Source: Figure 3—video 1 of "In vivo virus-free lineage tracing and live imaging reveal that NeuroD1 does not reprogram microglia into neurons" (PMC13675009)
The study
The authors use virus-free mouse genetics to switch on the transcription factor NeuroD1 in microglia, and follow the fate of these cells by immunostaining, live imaging and single-cell RNA sequencing, in uninjured and injured brain.

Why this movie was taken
It is the live-imaging part, in uninjured CX3CR1-CreER::LSL-NeuroD1-IRES-GFP mice. Tamoxifen (four daily doses) turns on NeuroD1 together with GFP in CX3CR1-expressing cells. GFP, shown in greyscale, is the only marker; there is no neuronal marker. The sensorimotor cortex of anaesthetised mice was imaged by two-photon microscopy through a cranial window, about 100 µm below the dura, at 18, 22, 26 and 30 days after tamoxifen. The printed label (d18 to d30) gives the day. Single panel; scale bar 50 µm. Yellow arrowheads were added by the authors to mark positions of interest. Stacks used 2 µm steps and planes were acquired at 1.06 Hz; whether successive frames within a day are depth or time is not stated.

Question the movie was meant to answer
What happens to the shape, position and number of individual GFP-positive cells between imaging days?

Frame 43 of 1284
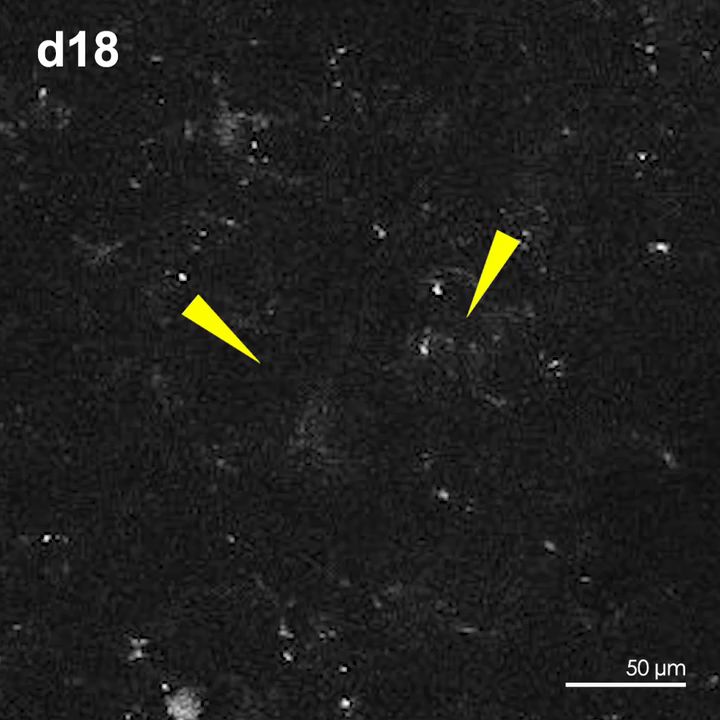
Microglia, the brain's resident immune cells, tile the cortex in roughly separate territories; each normally keeps its small soma in place for days to weeks while fine, branched processes survey the surrounding tissue. Here tamoxifen-activated Cre has switched on NeuroD1, a transcription factor that drives neuronal differentiation during development, in CX3CR1-expressing cells, with GFP made from the same transcript. Following the same cortex over days tests what becomes of each cell: it could stay a microglia, take on another shape, move or die. GFP reports that the construct is expressed, not that a cell has become a neuron, and its loss could mean either death or silencing.

At day 18, this plane contains few well-resolved cells. A rounded body roughly 13 µm across, near the lower edge, is probably a soma, and a faint radiating patch on the left resembles a ramified microglia. The fainter hazy patches may be somata slightly out of focus. Scattered bright specks, only a few micrometres wide, are too small to be whole cells; they could be cut processes, GFP-filled debris or autofluorescent lysosomal material such as lipofuscin. Neither arrowhead points to a clear cell here, which may simply mean that the marked cells lie at another depth, so absence cannot yet be read as loss.

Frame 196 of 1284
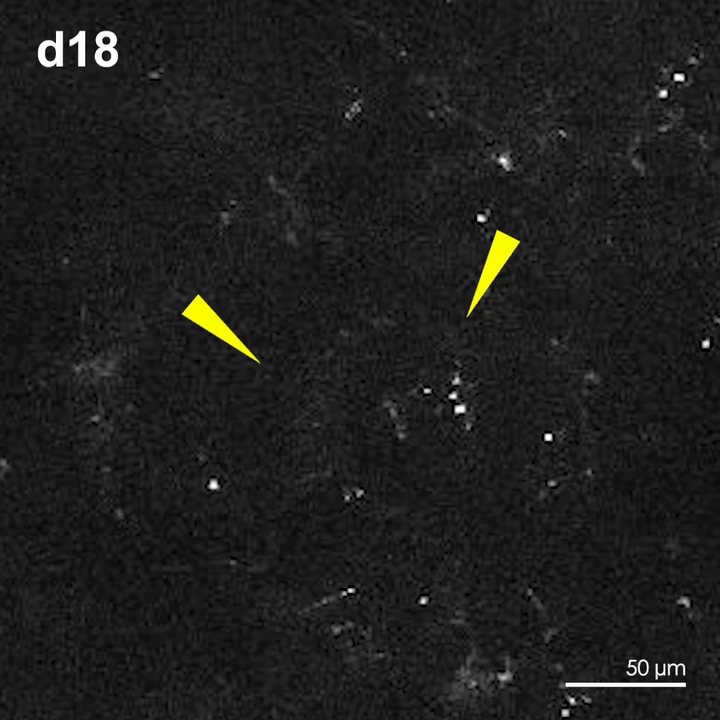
At day 18 the two marked cells are present and intact: each has a compact, GFP-filled soma with a few processes. They lie roughly 55 to 60 µm apart, in keeping with microglial tiling. Their appearance and loss here are almost certainly the focal plane passing through them, not birth and death. Somata across the field brighten and fade in staggered order, and those at the arrowheads give way to thin processes, as expected when a cell is sectioned from body to arbor. This supports the earlier suggestion that the marked cells lay at another depth; the central hazy patch was one of them, out of focus.

The left-hand cell sends out several fine branches, while the other is wedge-shaped with a long process, though breathing motion could sharpen that outline. Both still look broadly microglial, which says little about their transcriptional state. By now the plane holds mostly specks and process fragments, so the near-empty field is not cell loss. Later days must be compared through the whole depth.

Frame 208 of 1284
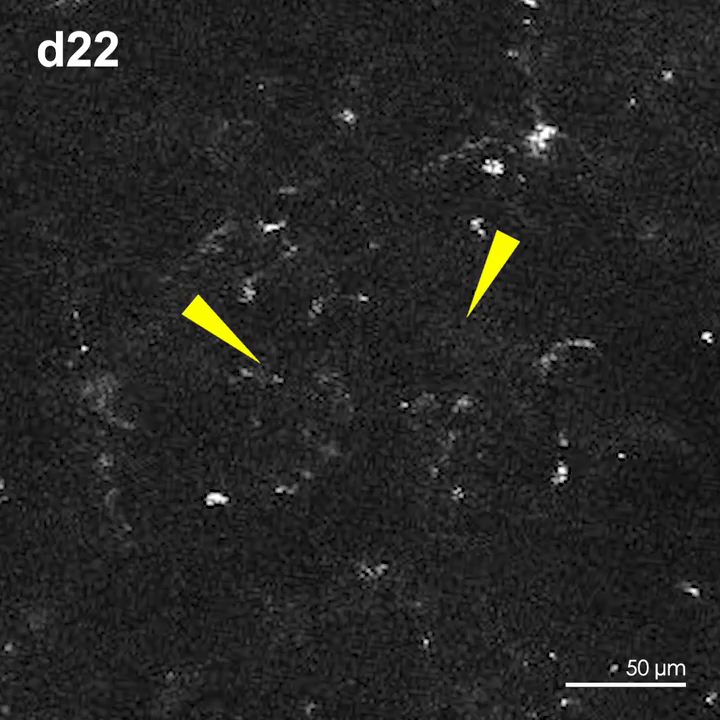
Four days have passed between these views, so the abrupt change joins two imaging sessions and shows no microglial behaviour happening in real time. At day 22, GFP still marks cells with microglia-like form. An irregular soma about 12 µm across, near the upper right, seems to send a thin process 40 to 50 µm across the tissue; it lies within about 10 µm of a soma seen there on day 18, so it is probably the same cell. A curved process lies right of the right-hand arrowhead. Expression therefore persists in some cells, but these shapes do not show neuronal conversion.

The hazy ramified patch on the left and several compact bright spots lie within a few micrometres of similar day-18 features. They may be the same structures, which would fit stationary cells or long-lived lysosomal deposits, although matching from single planes is uncertain. Neither arrowhead points to a clear soma, only small fragments near the left one. Because the depth may differ, this is not yet evidence that either marked cell died, moved or lost GFP.

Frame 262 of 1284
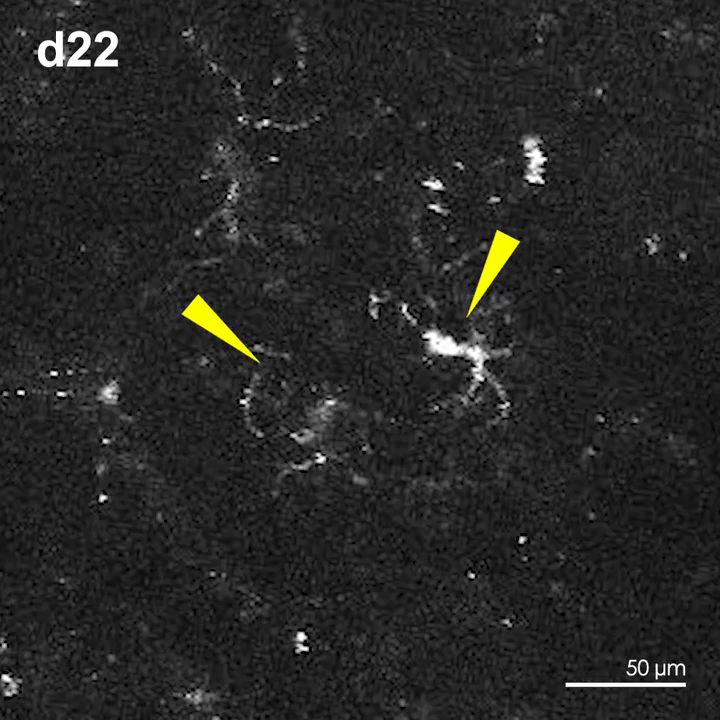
At day 22 the right-hand marked position still holds a GFP-positive cell with a microglial form, so this cell has probably survived, stayed in place and kept expressing the construct. Its outer branches appear first, then a hazy body that sharpens into a bright, elongated soma, about 35 µm long including the bases of its processes, with forked branches on one side and a thinner one on the other. That order fits the focal plane passing from arbor into soma; microglia would be unlikely to build a cell body this way.

Near the left arrowhead, a fine curved process and a hazy body are emerging. The body lies almost 60 µm from the right-hand soma, matching the day-18 spacing, so it is probably the other marked cell, still out of focus. The ramified patch at far left also resolves into a soma, then fades.

The right-hand cell's elongated soma resembles its day-18 wedge, and nothing here indicates neuronal conversion.

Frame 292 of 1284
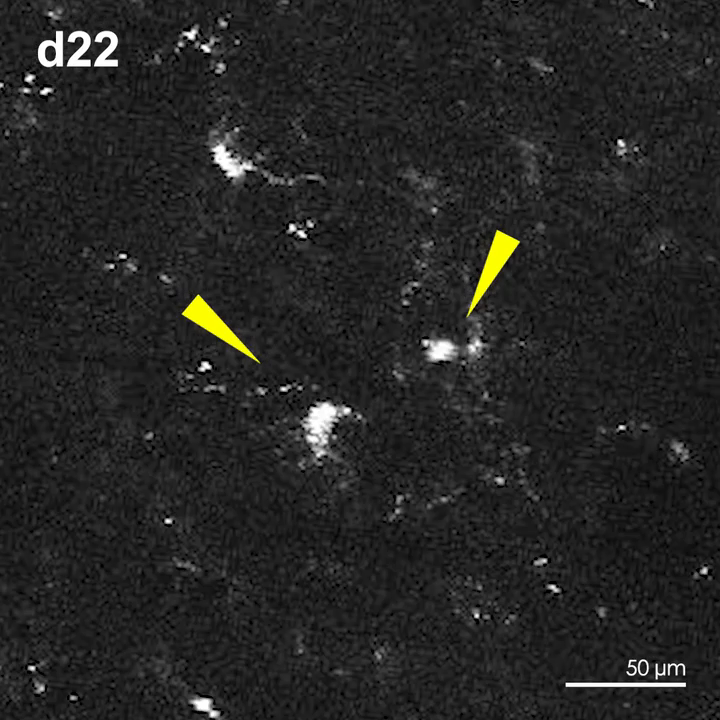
Both marked cells have probably lasted to day 22 with GFP still on. The hazy body below the left arrowhead sharpens into a bright, curved soma a little over 20 µm long with a short hooked process, almost 60 µm from its neighbour, as on day 18.

The cells also keep their depths. On day 18 the upper-left and left cells peaked before the right-hand one and the far-left cell came last; now the far-left cell came first, then the right-hand, the left and the upper-left. The whole sequence is reversed, so the two stacks were probably shown in opposite depth directions through cells that had not moved.

As the left soma brightens, the right-hand cell loses its branches and then its thick connecting stalk, leaving a rounded body about 12 µm across and a separate fragment. It is probably not retracting or breaking up; the focal plane is leaving it, having shown that its outline was a compact soma plus a stout primary process. The upper-left cell likewise resolves from a faint arbor into a crescent-shaped soma with a process of roughly 35 µm. Specks beside the left cell could be cut branches; beading from stress cannot be excluded.

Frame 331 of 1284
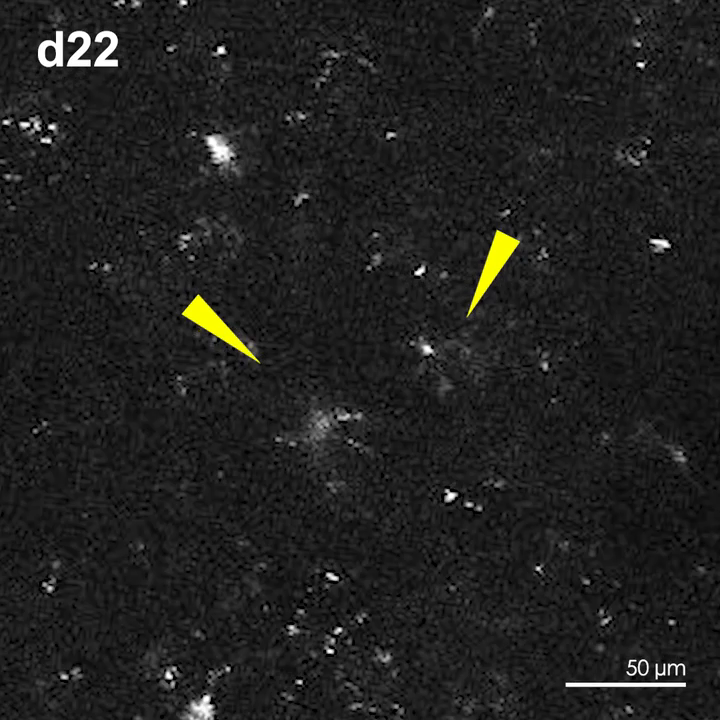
The left marked cell looks ramified at day 22, with fine branches on several sides of its soma, a form still typical of microglia. Its curved soma first becomes a compact oval about 15 µm across, then dims quickly to a haze from which thin processes spread over roughly 40 µm. This is most likely the focal plane passing from soma into arbor, not death or GFP silencing: the upper-left cell stays bright meanwhile, which also argues against general bleaching.

The right-hand cell dwindles to a small spot, and a short process beside it shows only briefly, so this plane is probably leaving the cell's last parts. The upper-left cell loses its long process from view but keeps a compact soma. This staggered order fits stationary cells lying at different depths.

The specks left of the left cell change from level to level, favouring cut branches over beading. No division, migration or neuron-like shape is evident.

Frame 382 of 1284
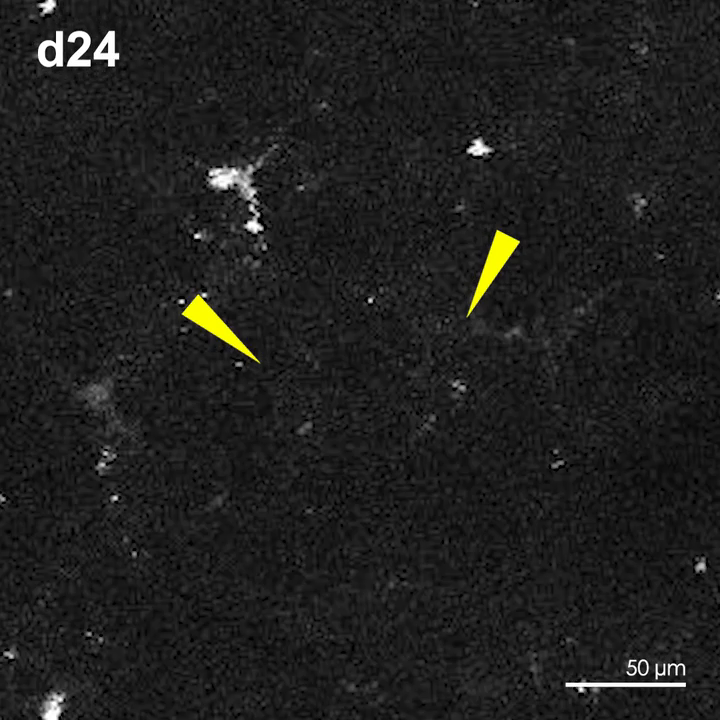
The recording has moved to another session, two days on by its printed label (day 24, a day the methods do not list), and GFP still marks cells with a microglial form. Near the upper left, a hazy body and fine process sharpen into a bright soma about 12 µm across, with one branch running up and right and a thicker one descending roughly 20 µm to a bright spot. This order fits the plane moving from arbor into soma. The cell lies about 12 µm from the upper-left soma of day 22, but it cannot simply be assumed to be the same cell at rest: that soma came late in its sweep, whereas this one is sharp near the start, while the far-left ramified cell emerges early on both days. It may have moved in depth, or be a different cell.

Its descending branch looks beaded, which could reflect undulation through the plane, inclusions or stress.

Neither arrowhead has a soma nearby, only a small spot below the right one that dims. Both earlier sessions also opened without clear marked cells, so loss cannot yet be concluded. Before the session changed, the left marked cell merely faded further.

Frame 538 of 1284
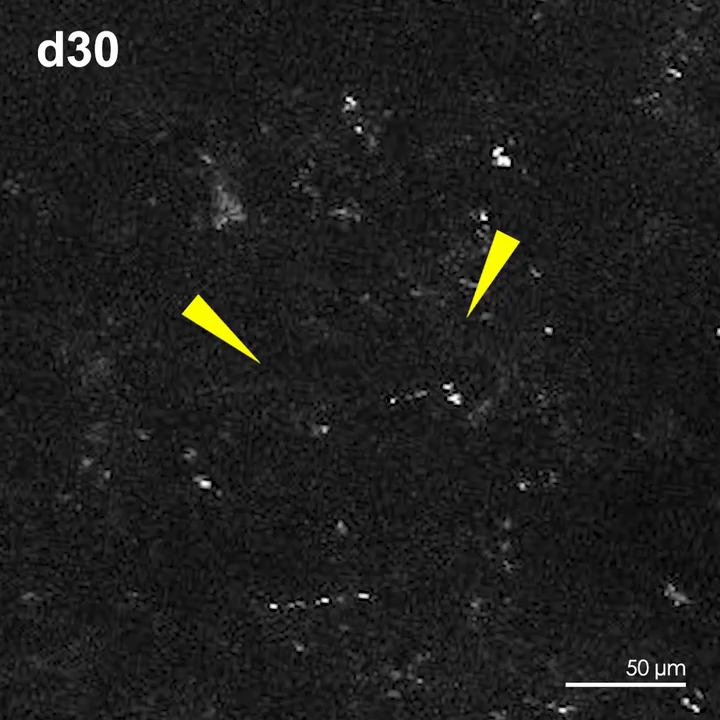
Both marked cells have probably survived to day 24 with GFP still on, which settles the doubt left when that session opened without them. The right-hand cell resolves from a faint streak into a bright wedge with a tapering process, close to its earlier shape, then shrinks to a rounded spot. The left cell sharpens later into a compact soma. Their order matches day 22, and they still lie almost 60 µm apart, so they have probably kept their places in depth as well as laterally.

Two neighbours did not. The upper-left soma now lies about 25 µm from its day-22 depth relative to the marked pair, so either it travelled within two days or another cell replaced it. The upper-right soma, clear on days 18 and 22, is missing from the day-24 sweep, where only a small bright spot remains nearby. That cell could have moved out of the stack, died or silenced GFP. In other adult mice, about 5% of microglia move in a day, by 24 µm on average (PMC10629543).

By day 30 the upper-left site holds a body over 20 µm long with a process reaching up and right, perhaps the day-24 cell. No soma lies at either arrowhead yet; this sweep may not have reached their depth. Beaded rows are not evidence of axons.

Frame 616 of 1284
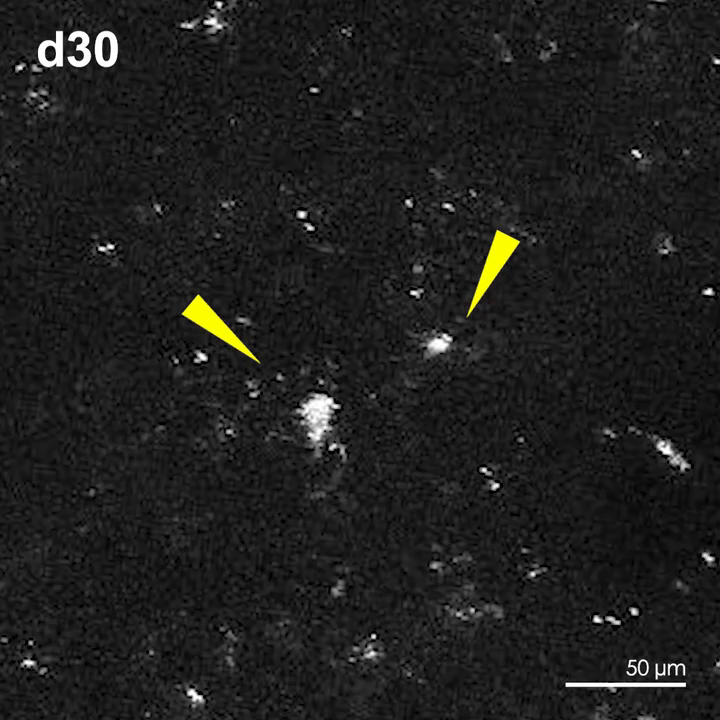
Both marked cells have probably survived to day 30 with GFP still on, so their absence when this session opened was a matter of depth. The right-hand cell emerges as a faint process some 50 µm long, then as an elongated soma with a bright spot at its far end. It becomes a compact body about 13 µm across, then dwindles as the left cell sharpens into a tapered soma about 20 µm long with a small curled process below. As on days 22 and 24, the right-hand cell comes first and the somata lie nearly 60 µm apart, so neither has clearly migrated relative to the other. The long process was partly visible before and is not evidence of an axon. No extra soma beside either cell suggests division.

Their neighbours are less constant. The upper-right site still has no soma, and the upper-left cell came a further 15 µm or more ahead of the marked pair, which would fit continued movement in depth.

The far-left ramified cell comes and goes before the pair. A rod-shaped cell near the right edge, about 15 by 5 µm, occupies nearly the same site as on the earlier days; it could be a microglia or a perivascular macrophage, which also expresses CX3CR1.

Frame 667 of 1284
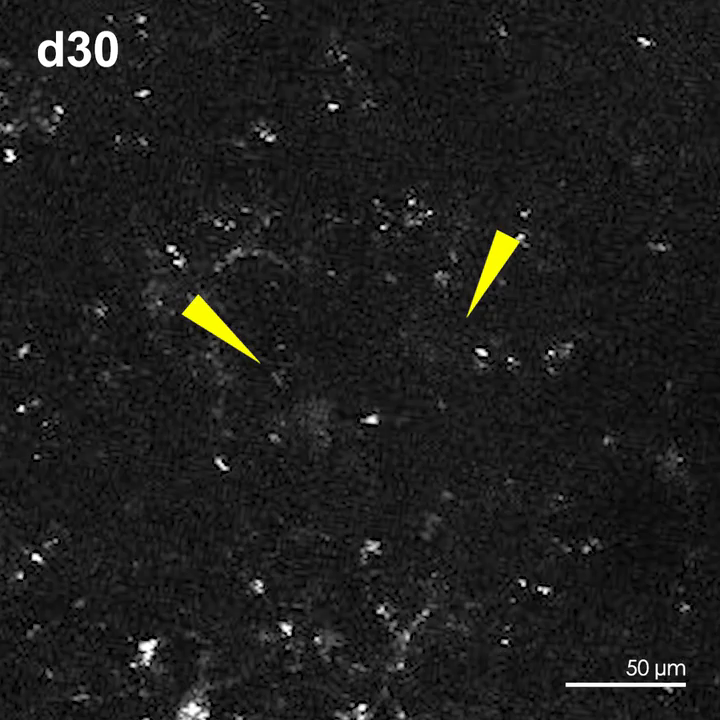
By day 30 the left marked cell still has the rounded soma and thin processes of a microglia, eight days after it showed much the same form. Its tapered soma becomes an oval about 14 by 20 µm, then a faint haze, repeating the day-22 sequence, while the right-hand cell dwindles first to fragments. The focal plane is most likely leaving both cells, so this fading is not death or GFP silencing.

The curled process below the left soma gives way to short pieces lying progressively farther out, up to about 45 µm. This is probably one branch running obliquely through depth, cut level by level, rather than growing or breaking up. Few other branches are clear; a sparser arbor than on day 22 is possible, but so is weaker signal.

The rod-shaped cell fades into an arc bordering a darker rounded zone. If that zone is a vessel, a perivascular identity becomes more plausible. A forked arbor and a bright body, probably other microglia, emerge near the lower edge.

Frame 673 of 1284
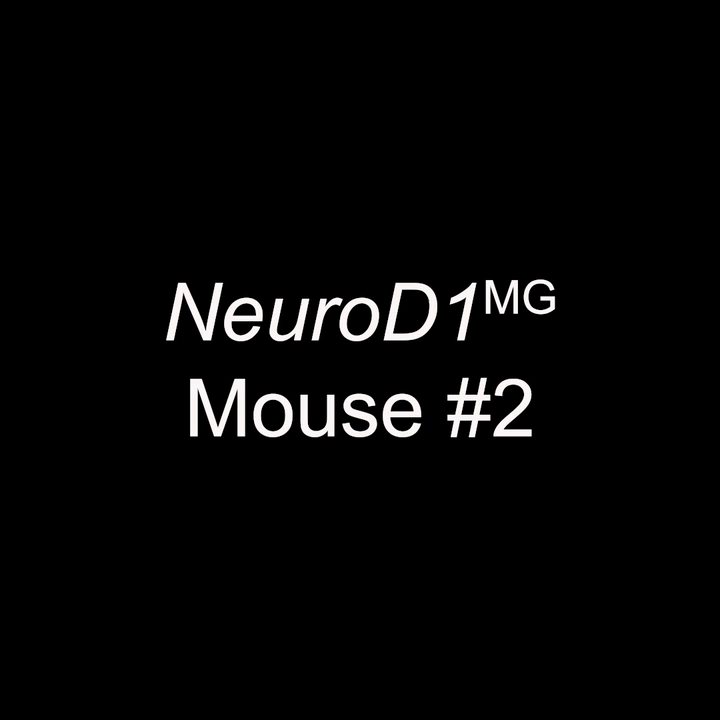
No cells are in view now: a title card closes the first animal's record and introduces a second NeuroD1-expressing mouse (MG presumably means microglia), so the sudden loss of GFP is an edit, not cell death or silencing. In mouse 1, the two marked cells most likely survived from day 18 to day 30, holding their spacing, their order in depth and a broadly microglial form, with no clear migration, division or neuron-like shape.

The unmarked neighbours temper that picture: an upper-right cell was not found after day 22, and the upper-left cell on days 24 and 30 lay at a different depth from the one before. The marked pair may therefore be among the steadier cells. The record also says little about cells that died or lost GFP before day 18, and with no neuronal marker, shape alone cannot exclude changes in gene expression.

The second mouse can test whether this stability is reproducible. Its cells are a separate population, so their shape, number and brightness should be followed from their own first session, not compared cell by cell with mouse 1.

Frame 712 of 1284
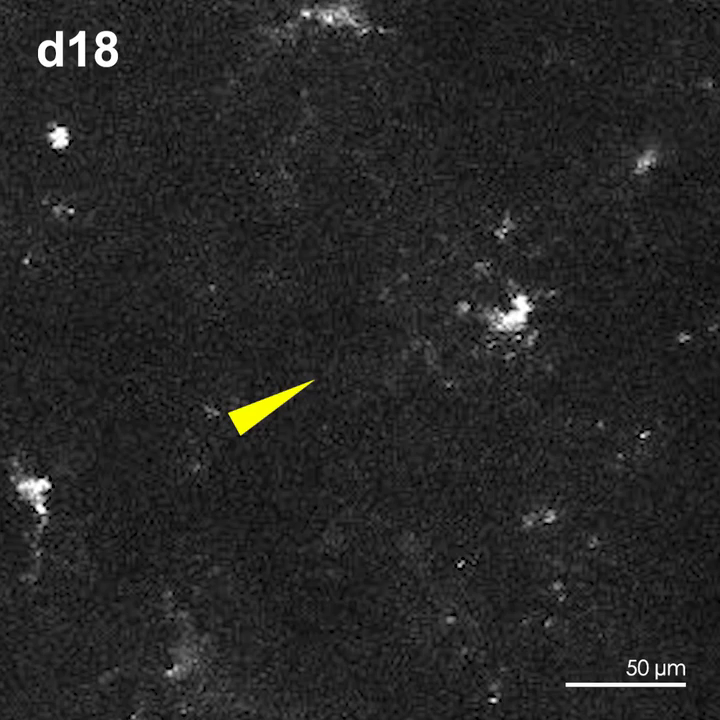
In the second mouse, cortical cells also express GFP at day 18 and several look microglial, so the construct is active in both animals. The best-resolved cell, right of centre, has an irregular soma about 15 to 20 µm across, surrounded by broken, fine fragments that are probably branches cut by the focal plane. A cell at the left edge sends a thin, beaded process roughly 35 µm from its soma, and another near the upper edge spreads processes to both sides. These somata lie far apart, as expected if microglia hold separate territories, although only GFP-positive cells in this plane are visible.

A compact body about 9 µm across at upper left shows no branches. It could be the cap of a soma, a rounded, stressed cell or debris; neighbouring depths should help distinguish these.

The single arrowhead points to tissue with no clear soma. Mouse 1's marked cells also began out of view, so this is probably depth, not loss.

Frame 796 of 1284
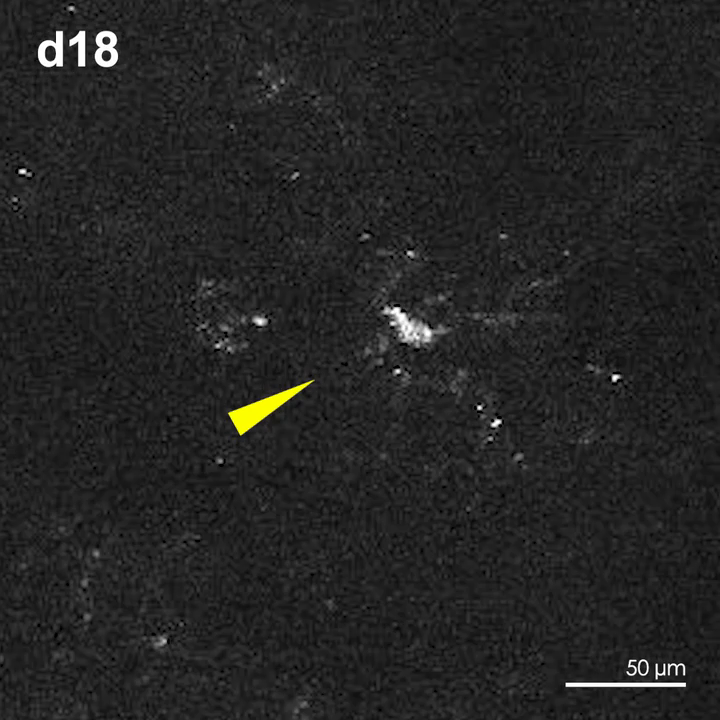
The marked cell of mouse 2 is present at day 18, GFP-positive and microglia-like. Fine branches up to about 30 µm long converge on a small bright point, which then widens into an irregular soma about 25 µm long, directly ahead of the arrowhead. Arbor before body fits the plane entering a stationary cell, and supports depth as the reason it was missing earlier.

The earlier well-resolved cell is probably a different one: its soma lay about 43 µm away and faded to haze before this body appeared, so this is not migration. That spacing is compatible with neighbouring microglial territories.

A rounded body about 12 µm across, near the lower edge, also came and went with a short process. The small upper-left body shrank without showing branches, so a rounded cell or debris remains possible. Bright spots along the marked cell's lower branches may be cut processes or inclusions. This cell is now the baseline for mouse 2; its form shows no neuronal conversion.

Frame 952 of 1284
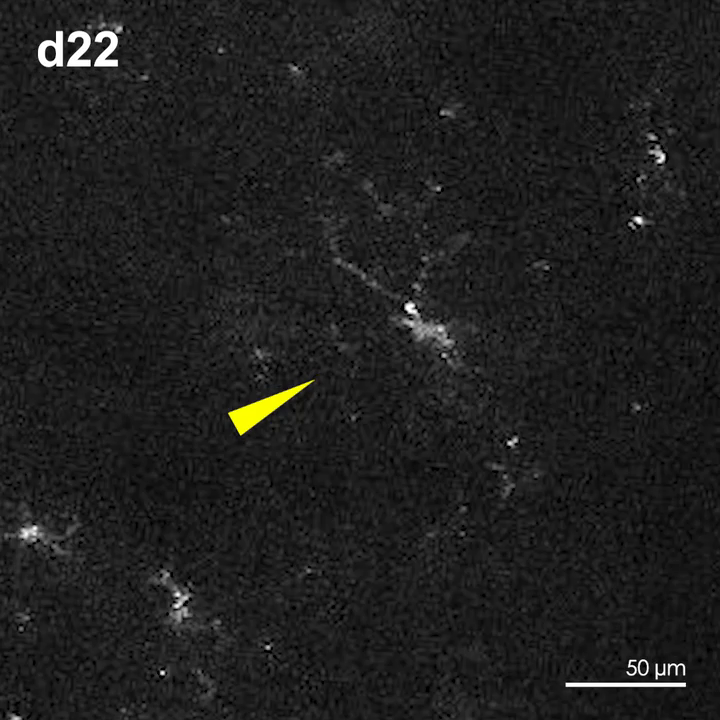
The marked cell of mouse 2 has probably survived to day 22, stayed in place and kept expressing GFP. At day 18 its soma fades to haze, leaving a process toward the right, then little more. The label then changes to day 22, and beaded fragments and haze at the marked position give way to an irregular soma. It lies about 7 µm from its day-18 position, but the upper-right and lower cells have shifted by similar amounts in the same direction, so this is realignment rather than movement. Arbor before body again fits the plane entering a stationary cell.

One neighbour does not reappear. The branched cell that lay about 43 µm to the right on day 18 has no soma at its expected site and depth; only a diffuse haze opens the sweep, about 40 µm away. It could have moved shallower, died or lost GFP.

One thin process of the marked cell now runs nearly 40 µm up and left, with a shorter branch up and right. Remodelling cannot be separated from a different depth or tilt, and such a process is not evidence of an axon. The bright spot on the soma could be a branch base or a lysosomal inclusion. Of two microglia-like cells at lower left, one lies about 16 µm from a day-18 cell, too loose a match to claim identity.

